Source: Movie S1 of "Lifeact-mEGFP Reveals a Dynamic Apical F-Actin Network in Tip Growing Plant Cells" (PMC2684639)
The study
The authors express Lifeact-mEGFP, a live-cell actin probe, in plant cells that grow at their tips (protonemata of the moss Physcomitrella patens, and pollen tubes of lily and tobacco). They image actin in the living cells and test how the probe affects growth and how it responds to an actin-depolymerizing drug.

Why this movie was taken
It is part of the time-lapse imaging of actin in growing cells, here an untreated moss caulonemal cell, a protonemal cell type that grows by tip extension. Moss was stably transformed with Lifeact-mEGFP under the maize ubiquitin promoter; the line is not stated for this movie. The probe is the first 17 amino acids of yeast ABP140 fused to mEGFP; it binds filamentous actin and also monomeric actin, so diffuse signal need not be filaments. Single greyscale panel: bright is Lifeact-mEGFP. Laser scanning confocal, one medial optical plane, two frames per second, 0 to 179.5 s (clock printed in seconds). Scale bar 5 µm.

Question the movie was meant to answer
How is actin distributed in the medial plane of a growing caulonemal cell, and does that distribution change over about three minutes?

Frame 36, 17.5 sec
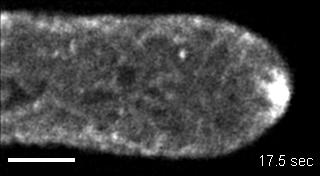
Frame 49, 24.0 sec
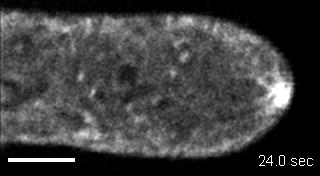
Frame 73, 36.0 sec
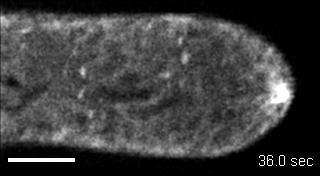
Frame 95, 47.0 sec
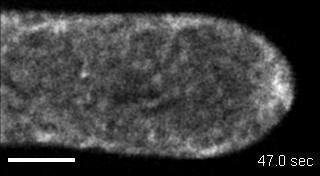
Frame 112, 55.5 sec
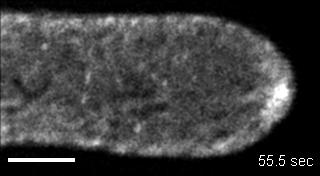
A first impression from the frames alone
Actin puncta brighten and fade at fixed sites for about 30 s instead of travelling. Seen in frames: compared across the sheets, a punctum near 8 µm behind the apex occupies nearly the same place at 17.5, 20.5, 24, 30.5, 35.5, 41 and 51 s, although it fades in between. A second site near 15-16 µm does the same from about 24 to 56 s, with a neighbour about 2 µm to its side. The notes treated many of these as separate puncta or slow carriers. Recurrence at one place suggests a tethered structure. Inference: it could be a stable nucleation site, an endomembrane contact, or a fixed bundle crossing the plane that flickers as it sways. If actin is assembled there repeatedly, these would be long-lived subapical actin-organizing sites, which the background does not mention.

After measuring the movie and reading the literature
Two actin specks persist in moss tip cell
In one growing moss tip cell, 2 of 348 tracked actin specks lasted 27 and 52 seconds while flickering (one of them nearly parked for 35 seconds), but each was one continuing object that then disappeared, so the movie does not show fixed sites where actin is rebuilt again and again.

The first reader saw actin specks recur at two places in the subapical cytoplasm and proposed long-lived actin-organizing sites. The full 2 Hz series keeps part of the observation and removes the reason for the proposal. What the specks are cannot be decided: there is one optical plane, no marker, and no matched second movie.

Seen: of 348 tracks in this cell, 2 last more than 11 s, while 95% last 6 s or less. Speck A, 8 µm behind the apex, is one object from 0 to 52.5 s with no gap over 1 s. From 17 to 52 s it stays within 0.13 µm (sd) and fills its small disc in 90% of frames; random discs away from the sites never exceed 21%. Speck B1, at 15.8 µm, is linked for 26.5 s but wanders twice as far. Its neighbour B2 is not one fixed speck.

'Brightens and fades at a fixed site' misleads. A wandered 1.4 µm before parking, and after 53 s neither spot was active again (0% and 0.4% occupancy), though bleaching may hide weak returns. The recurrence in the still sheets is one flickering object sampled every few seconds. Slow movement alone need not mean a tether: one dark vesicle nearby lies between A and B1 in mobility.

Untested: identity and cause. I lean, at about even odds, to bundle segments crossing the plane, because in one later episode specks joined an in-plane streak about 1.5 µm beside the first site, and site B showed short streaks. Much speaks against certainty. A itself never became a streak, the clear streaks at B follow the end of the B1 track, the bridge between paired specks is no stronger than between other pairs, and the shared elongation is general to this image. An actin-coated vesicle is the main rival. A and B1 brightness partly co-varies (rho 0.53; 0.36 detrended, p 0.07), unexplained: neither follows frame-wide mean, edge or texture.

The paper uses this movie for the apical focus and filaments; figure 3A, the only figure of this cell, skips the episode. The nearest other paper I opened concerns apical moss foci. What is left as new is the dwell time of two specks in one cell. Primary moss formin papers were not reached, so I do not claim absence from print. Interest is low: a descriptive detail that a fast z-stack would settle.

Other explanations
1. Actin or probe on a vesicle or endomembrane body held in the cytoplasm (about 30%). For: A is compact, one object for 52 s, moves then parks; one dark vesicle is comparably immobile, so crowding could suffice; bright dots remain in 0.5 µM latrunculin, figure 7B. Against: no marker; specks in the 95-101 s episode join a streak.
2. Stable nucleation or actin-organizing site, the first reader's idea (about 7%). For: A parked 35 s, beating all random positions. Against: A came from elsewhere; 0 of 2 sites active again after 53 s (0% and 0.4%); no filament seen emerging repeatedly.
3. Different specks passing by chance: less than 3% for A and B1 (near gap-free tracks, random-position test), but likely in part for B2.
4. Imaging cause of the flicker (about 10%; not of the specks themselves): against it, no duplicates, no outline shift, no tie to frame-wide measures; for it, A and B1 co-vary, unexplained. Local depth change cannot be excluded. Detections fall from 307 to about 105 per 30 s as interior signal falls, so bleaching may hide later specks and weakens 'no return'.

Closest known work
Nearest opened besides the source: PMC12235423 (keyword passages), LifeAct-Venus moss protonemata with spot-like actin foci at the apex, citing Finka 2007 and Wu and Bezanilla 2018. Same: lasting actin spots in moss tip cells. Differs: apical and tied to growth. What is left as new: only the dwell times of 2 subapical specks in 1 cell.
PMC2684639 (opened, source): same cell, specks undescribed.
Not opened, abstracts only: PMC5540898 (F-actin markers in tobacco pollen tubes); PMC5708734 (cortical actin clusters with Lifeact in animal cells); PMC6258422 (formins and membrane-originated actin in pollen tubes); PMC3820618 and PMC3817587 (plant formin reviews). Primary moss formin papers were searched for and not returned, so absence from print is not established.

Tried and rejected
Elongation as proof of a tilted bundle: rejected. Bridge line B1-B2: not above other pairs. Brightness tied to whole-frame sharpness: first measure circular, gone when the sites were excluded. Chance passage: rejected for A and B1, not for B2. Repeat assembly at a fixed spot: 0 of 2 sites returned. Repeat in other movies: not matched. A and B1 moving together: no, x and y uncorrelated (p 1.00, 0.40).

